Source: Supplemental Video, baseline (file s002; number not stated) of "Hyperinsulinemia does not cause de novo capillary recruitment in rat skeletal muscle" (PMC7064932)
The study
The authors use intravital video microscopy of the extensor digitorum longus (EDL) hind-limb muscle in anaesthetised 7-week-old male Sprague Dawley rats to test how raised insulin at constant blood glucose (euglycemic hyperinsulinemic clamp) affects capillary blood flow.

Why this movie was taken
It is the baseline recording, during saline infusion before insulin, to be compared with a recording made 20 min after the clamp began. The exposed muscle is transilluminated and viewed through a 10X objective; no dye is used. The grey video is the 442 nm channel, where haemoglobin absorbs light, so red blood cells (RBCs) look dark; plasma is not directly visible. The video is followed by a still, red-yellow functional image computed from a one-minute sequence, showing only vessels through which RBCs passed. The colour scale is not explained. Capture was 21 frames per second for one minute; playback speed is not stated. No scale bar or clock; vessels are not labelled.

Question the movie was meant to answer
Which microvessels carry RBCs at baseline, and how do RBCs move through them?

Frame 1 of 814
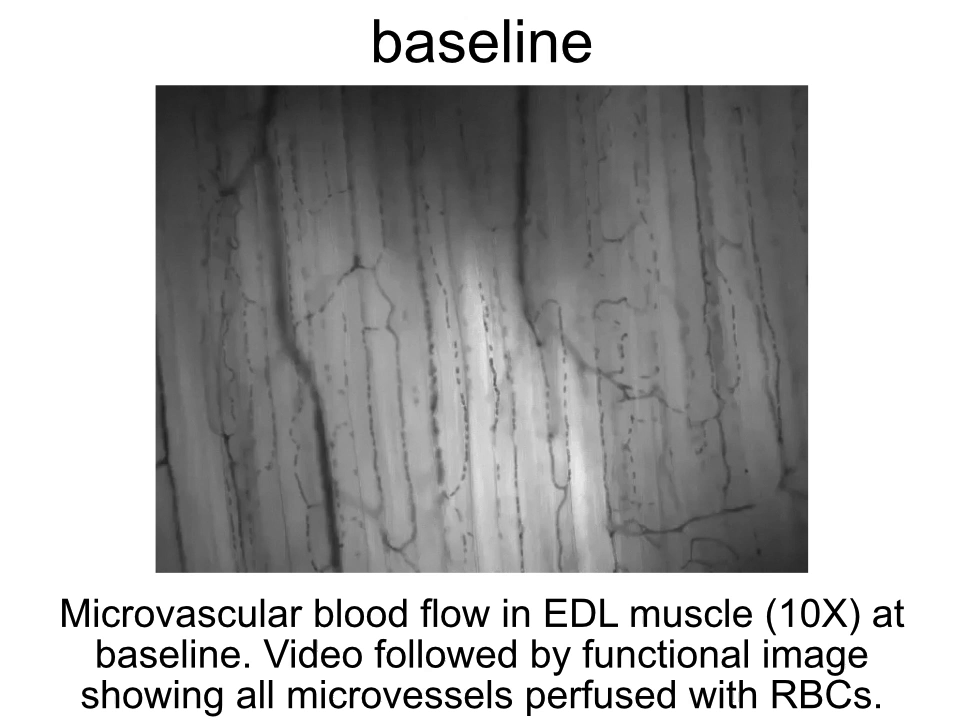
The rat EDL muscle is supplied by a capillary network that runs mostly parallel to its long fibres, with short cross-connections joining neighbouring capillaries. Arterioles feed this network and venules drain it. RBCs pass through capillaries in single file, separated by plasma, and unload oxygen to the adjacent fibres, while plasma delivers glucose and insulin. Arteriolar tone sets how much blood enters a group of capillaries, and branch points divide RBCs unevenly, so supply normally varies from one capillary to the next. In other work, insulin has been reported to dilate arterioles and alter muscle capillary perfusion, though the size of the effect is debated. This recording sets the pre-insulin reference.

At baseline, RBCs already occupy many capillaries across the field. Haemoglobin absorption resolves many of them as separate dashes, and the gaps are presumably plasma. Spacing differs between neighbours: some capillaries hold widely separated cells, while others form nearly continuous columns, which could mean higher haematocrit or cells blurred by speed or focus. Two wider, uniformly absorbing vessels, probably venules or arterioles, connect with finer branches. One still cannot show flow direction or speed, and capillaries holding only plasma would be invisible, so cell presence does not yet prove perfusion.

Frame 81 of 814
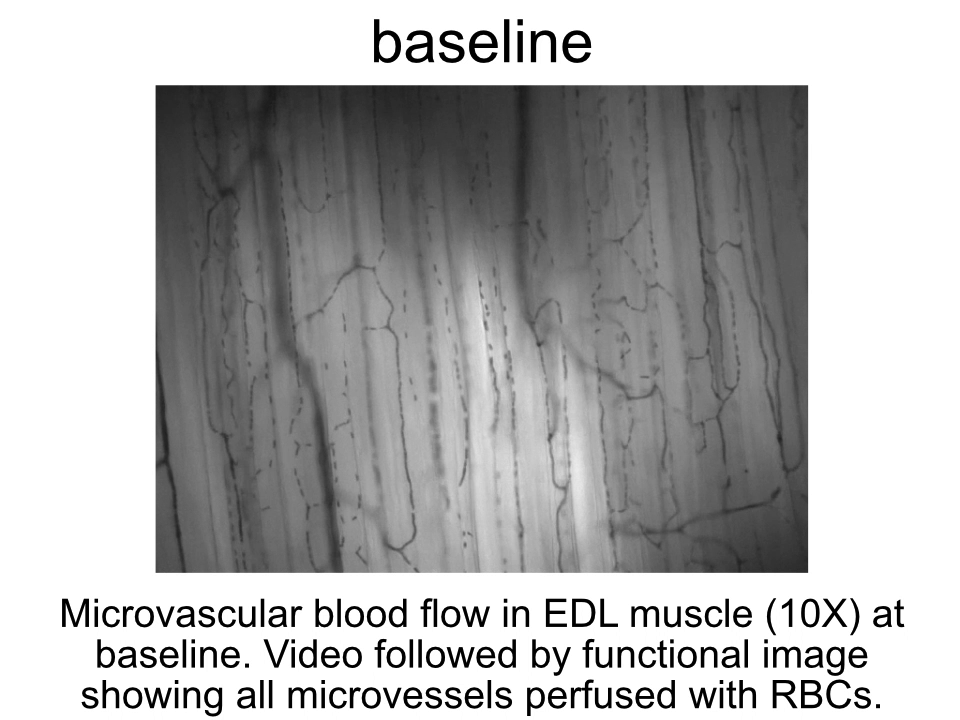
RBCs are moving through most of this network, but not all of it. In many capillaries their spacing pattern slides along fixed tubes, whereas a few files stand still: a short file between the left wide vessel and the looping capillary, another nearer the central wide vessel, and a longer beaded capillary just left of that vessel all keep the same cells in the same places. Cells there are stalled while neighbours flow, so the presence of RBCs is not the same as perfusion.

Flow direction can be followed in several vessels. In the neighbour of the looping capillary, RBCs run toward its curved lower end and join a deeper central capillary that carries blood back the other way. Its cells travel more slowly along the lower half than the upper half, so they crowd together, which probably explains the almost unbroken column that now fills the lower part. The looping capillary stays nearly continuously filled.

More capillaries look sharply resolved, while the wide vessels and the deeper central capillary blur. That fits a focal shift toward another layer, so I would not read it as capillary recruitment or a change in vessel tone.

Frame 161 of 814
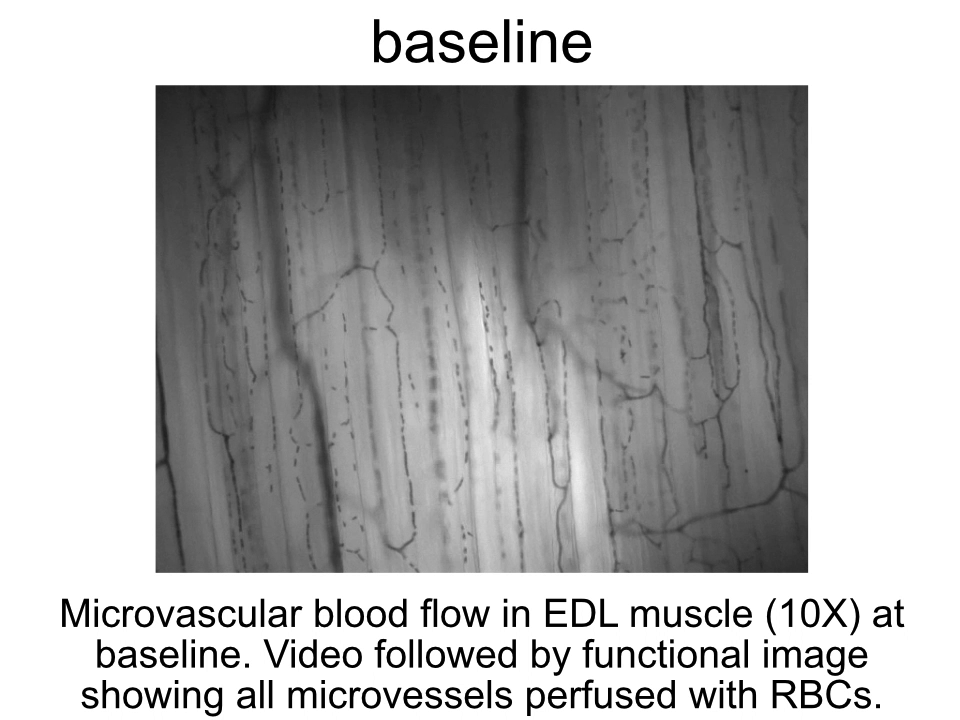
RBC supply to individual capillaries is fluctuating while flow continues. The looping central capillary, almost continuously filled at first, progressively opens into short trains and single RBCs separated by presumed plasma gaps, although its course and branches stay the same. Its dense filling is therefore not a lasting difference from its neighbours. Its cells also travel slightly slower rather than faster, so the wider gaps mean that fewer RBCs are entering, probably because cells are divided unevenly at the upstream branch.

The dense column in the neighbouring capillary also clears: it first extends past its former end, then breaks into separate cells and leaves a short group near the curve. That shows a passing train rather than a lasting plug. The short stalled files nearby do not move, so flowing and stopped capillaries lie side by side.

The wider right-hand vessel supplies capillaries. Plasma gaps in its RBC column travel along it to its junction, and cells then run away from that junction into the capillary and side branch beyond. It is therefore probably a terminal arteriole. Its contrast comes and goes with focus, which does not show recruitment.

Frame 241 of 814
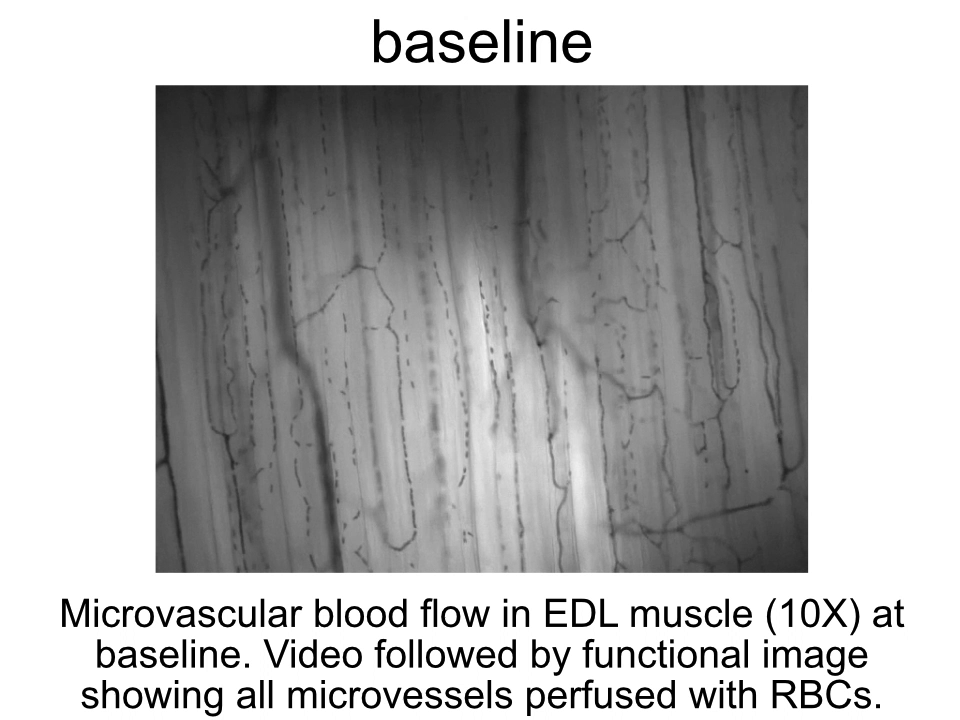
The network stays mostly perfused, but RBCs are beginning to slow across it while supply keeps shifting between branches. By the end of the interval cells cover less distance per frame in most capillaries I can follow, on both sides of the field, so this is a shared change and probably starts upstream. In the capillary that earlier cleared its dense column, a single-file train again reaches the curved lower end, which supports intermittent delivery rather than lasting loss of flow.

The small arch beside the central wide vessel stays well filled for much of the interval, then thins and ends nearly empty. A plasma gap enters from the limb away from the wide vessel and moves over the arch into it, with a few RBCs still crossing at about half their earlier speed. The nearly empty arch is therefore slowed and poor in cells, but not stopped.

Because the arch empties into it, the central wide vessel is probably a collecting venule. Its unchanged calibre therefore says little about arteriolar tone. The short stalled files still hold their cells in place.

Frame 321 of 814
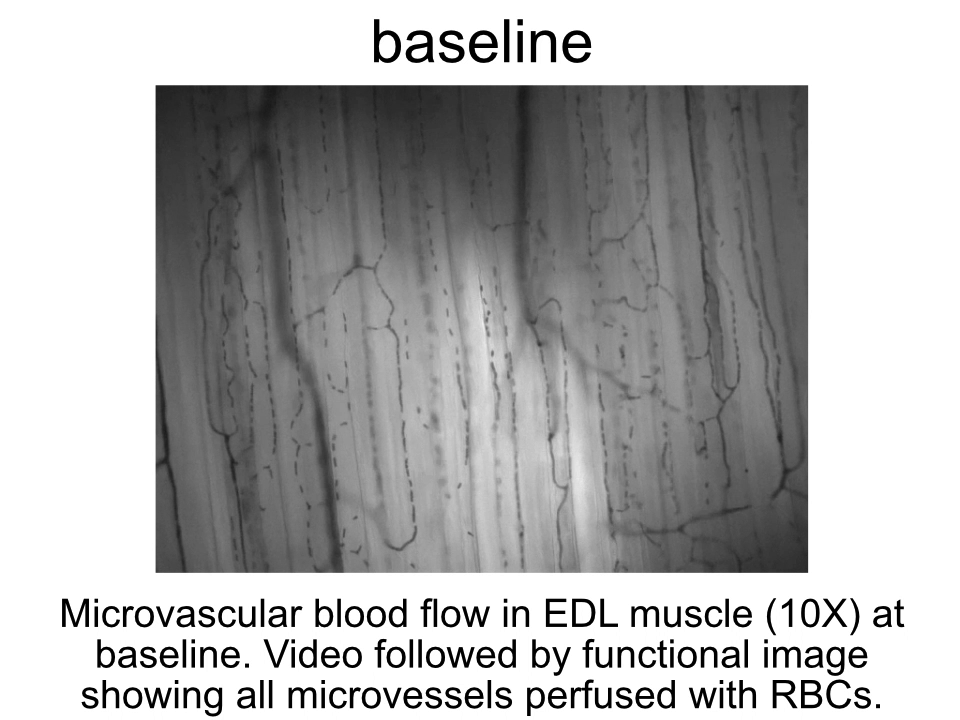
RBC flow is at its slowest, and this is shared: in the capillaries that can be followed across the field, cells cover roughly three quarters of the distance per frame they covered earlier. The arch beside the central wide vessel shows it best. A few widely spaced RBCs cross it slowly for much of the interval; then, late on, a closer file fills the curve and speed begins to recover. Its near-emptying was thus a passing gap in cell delivery combined with slow flow.

The looping central capillary stays mostly filled, with small swings between closer cells and presumed plasma gaps. In its neighbour, a dense train advances slowly through the lower half and the curved end clears in front of it. The beaded capillary left of the central wide vessel, stalled until now, starts to creep: its cells shift slightly downstream without separating from one another.

Two processes therefore seem to act together. Local RBC partitioning can explain opposite changes in cell spacing, whereas a common slow-down points to the upstream supply, probably arterioles outside the field or perfusion pressure. The calibre of the visible wide vessels does not clearly change.

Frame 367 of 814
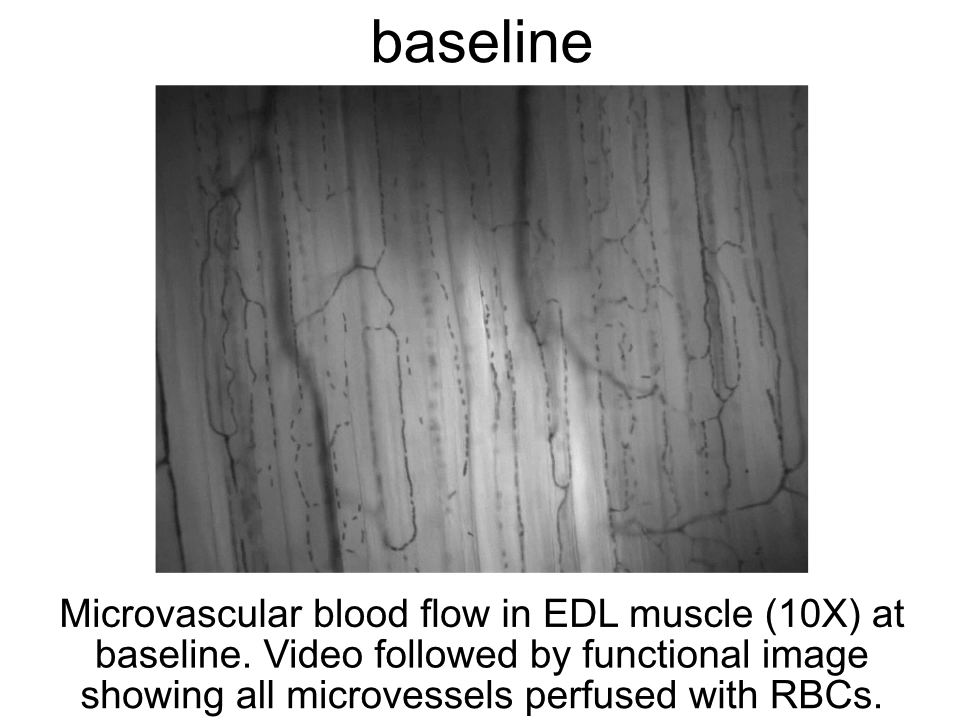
RBC flow is speeding up again in most of the network. Cells cover more distance per frame in the left-hand capillaries, the arch and the looping capillary, while visible vessel calibres show no clear change, so the cause is probably upstream. In hamster muscle, rhythmic constriction of arterioles makes capillary perfusion intermittent (PMC6345695); something similar could act here, although no pulsing arteriole is visible.

One path does the opposite. In the thin capillary beside the deeper central capillary, widely spaced RBCs slow down and come almost to rest just upstream of where they would join it. A small change in the pressure difference along this branch could stop it while neighbours accelerate.

In the neighbour of the looping capillary, the RBC file lengthens into the curved lower end, then breaks, leaving a short group beyond a gap, as cells run toward the curve and into the deeper capillary. The looping capillary becomes more filled. The beaded capillary left of the central wide vessel keeps creeping. The right-hand arteriole looks clearer, but this fits refocusing rather than recruitment.

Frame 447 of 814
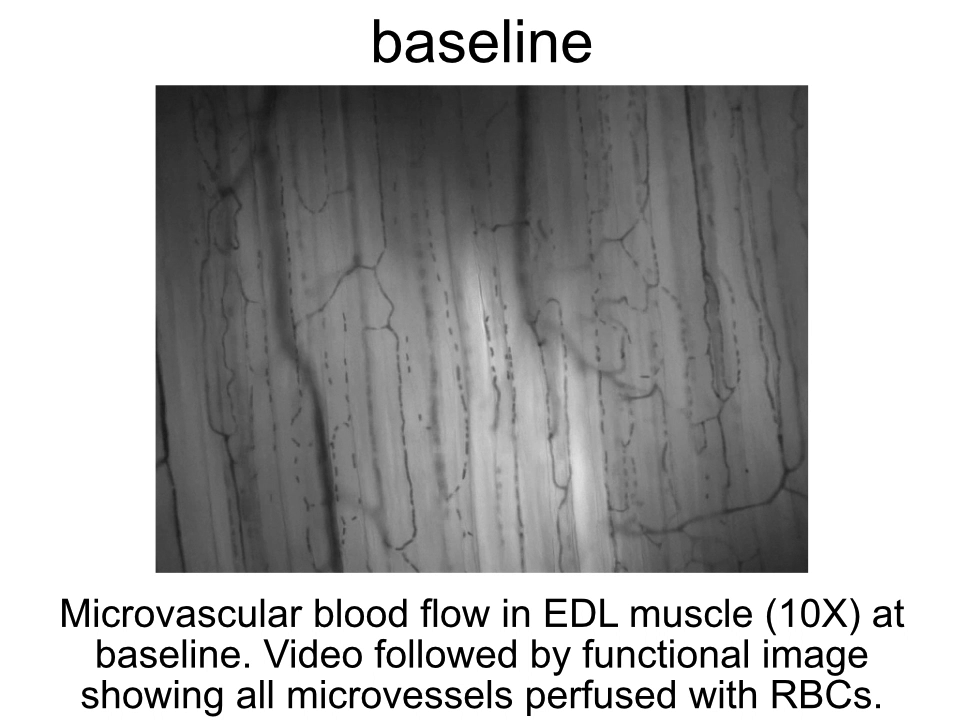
A stalled capillary is starting to flow again. Just left of the central wide vessel, the beaded file creeps faster through the interval, then its upstream cells move off together and the lower train begins to slide just before the interval ends. No visible vessel widens at that moment, so the pressure difference along this path has probably changed, or an obstruction out of view has given way.

This happens while RBC speed rises across most of the field, especially in the left-hand capillaries. The thin capillary beside the deeper central capillary is an exception: its few RBCs stand still throughout. The two short stalled files also stay put, so the faster flow does not reach every branch.

The neighbour of the looping capillary repeats its cycle of trains running into the curved end. The looping capillary stays nearly continuous, and its cells run down the limb and around the lower bend. A blurred branch links that bend with the left wide vessel; since the cells head toward it, it probably drains the loop. Its clearer appearance fits refocusing.

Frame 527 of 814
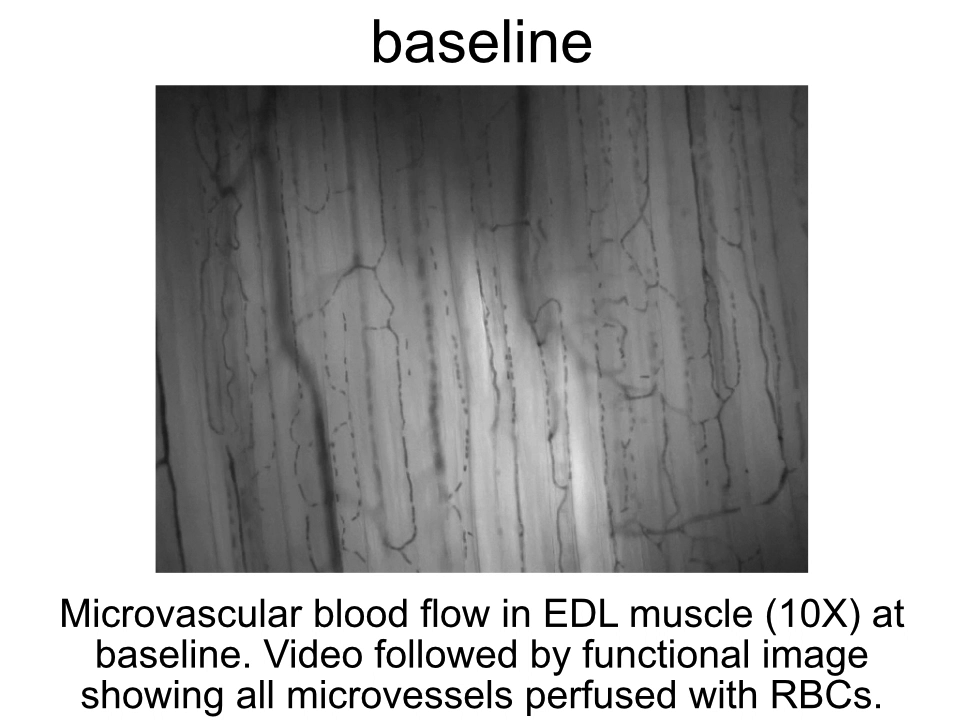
The capillary left of the central wide vessel regains continuous flow, the clearest change of the interval. Its old train of RBCs is pushed out downstream, a cell-free stretch follows, and new cells arriving from upstream then fill the path with a moving, nearly unbroken column. A stalled capillary has thus joined the flow at baseline, without insulin.

Two other paths also change. RBCs that were standing still in the thin capillary beside the deeper central capillary move on to join it, and that deeper capillary fills with a dense, blurred column. Between the far-left capillary ladder and the left wide vessel, two RBCs that had been at rest begin to slide late in the interval. The two short stalled files do not move.

Flow elsewhere is fast, so brief gaps sweep by quickly. The break in the right-hand arteriole is a plasma gap moving toward its junction, and the break at the left junction is another, travelling from the vessel that feeds it. The looping capillary opens into separate RBCs along its lower limb. Partitioning still shapes cell spacing, but faster supply and reopened flow show that it is not acting alone.

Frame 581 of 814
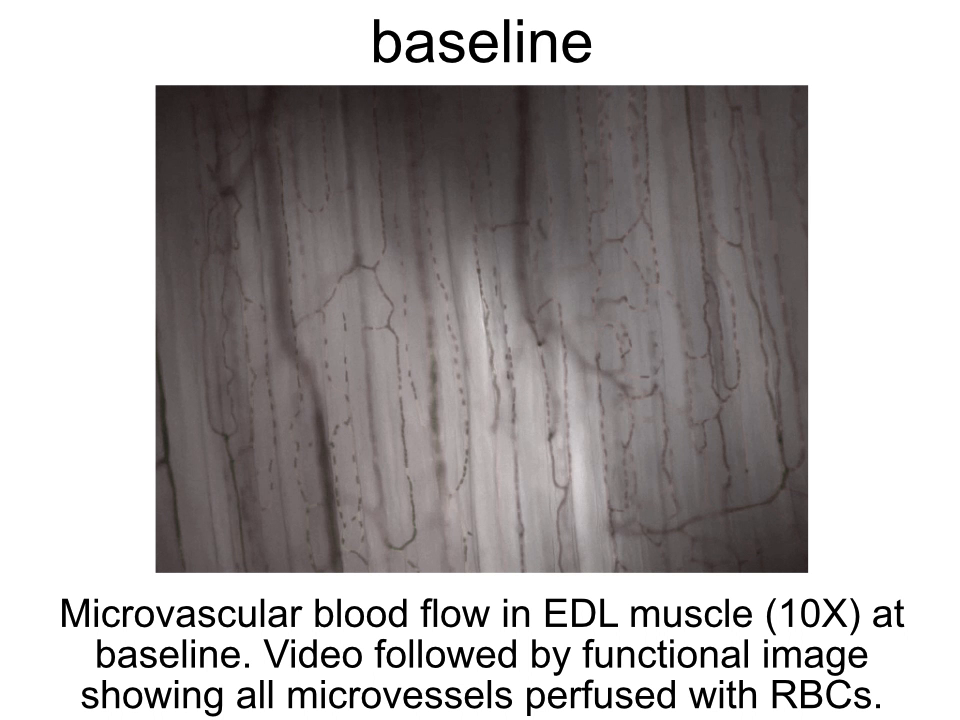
RBC flow stays fast to the point where the live view begins to fade, and the newly restarted capillary left of the central wide vessel keeps carrying a moving column. The looping capillary closes from separate cells into a nearly continuous column, then shows breaks in its lower limb. Its neighbour alternates between short groups and longer files that run into the curved end. Uneven partitioning upstream probably still sets this spacing.

The plasma gap in the right-hand arteriole has passed into its junction and another follows later, so such gaps are normal traffic in a supplying vessel. The two RBCs that had begun to slide beside the far-left ladder stop again further along, so flow in a single branch can start and stop. The two short stalled files remain in place. Visible vessel calibres do not clearly change.

The latest frame is already blending into the functional image, so its altered contrast and the apparent thinning of the small arch should not be read as changed oxygenation or flow.

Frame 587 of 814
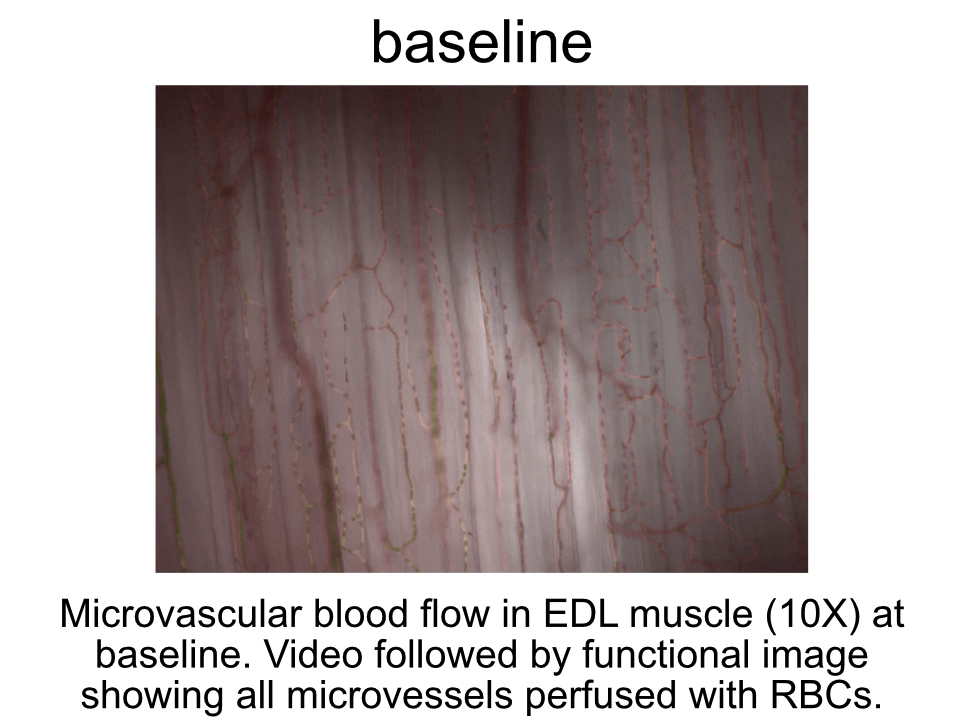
RBCs keep flowing while a map of the whole minute begins to fade in over them. Files in the looping capillary, its neighbour and the thin capillary beside the deeper central one still advance between frames, at speeds like those just before the fade. The map meanwhile adds traces across presumed plasma gaps. The looping capillary and its neighbour are both traced into their curved lower ends, as expected where RBCs passed repeatedly.

The small arch beside the central wide vessel also gains a clear trace, so its apparent thinning as the fade began was not loss of the path. Cross-connections and the right-hand arteriole appear too, which places them within the RBC-carrying network.

The short central files of dark RBCs that still lack an obvious trace are the ones whose cells stayed in place throughout the live recording, unlike their moving neighbours. Trace brightness cannot yet be read as speed or haematocrit, and darkening of the field is not deoxygenation.

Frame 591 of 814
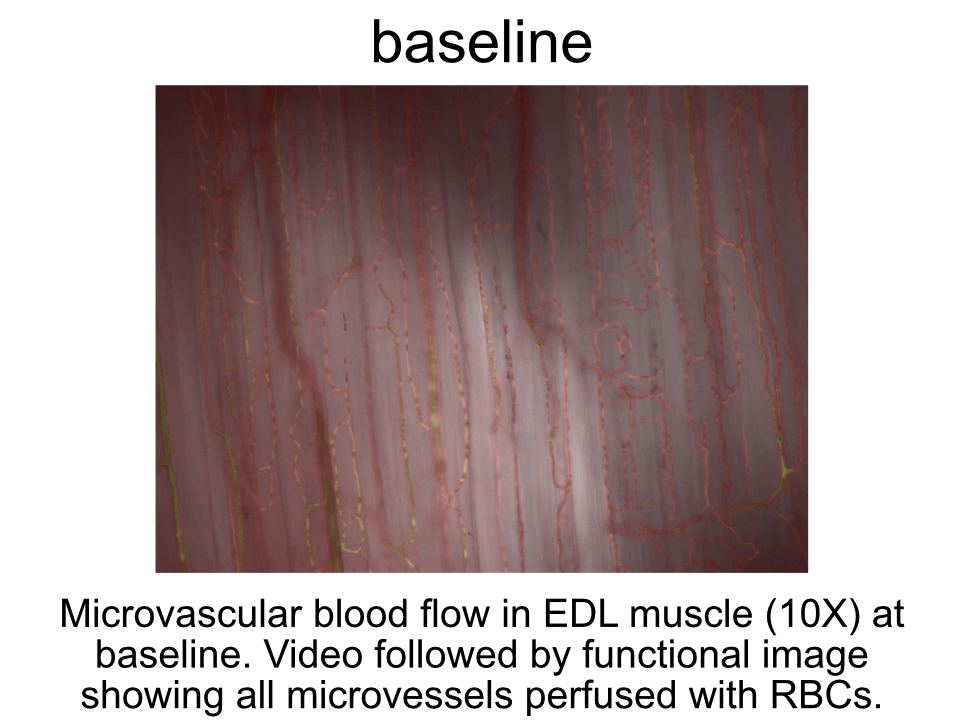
RBCs are still flowing beneath the strengthening one-minute map. In the thin capillary beside the deeper central one, a short train moves further toward the point where the two join, and the looping capillary and its neighbour keep advancing their cells. The pace is like that before the fade, so flow shows no new response.

What the map adds is connections. Near the upper part of the central wide vessel, a narrow capillary loop and a thin branch curving toward the vessel emerge where the live view showed only scattered cells or nothing clear. Farther left, a U-shaped link joining parallel capillaries becomes continuous. Such links give RBCs alternative routes, which fits the local redistribution seen earlier, though a summed map cannot show when each route was used or in which direction.

Two short files of dark RBCs, one between the left wide vessel and the looping capillary and one nearer the central wide vessel, still lack an obvious trace while their neighbours gain one. Their cells stayed in place through the live recording, so the lack of a trace fits stalled flow in these branches.

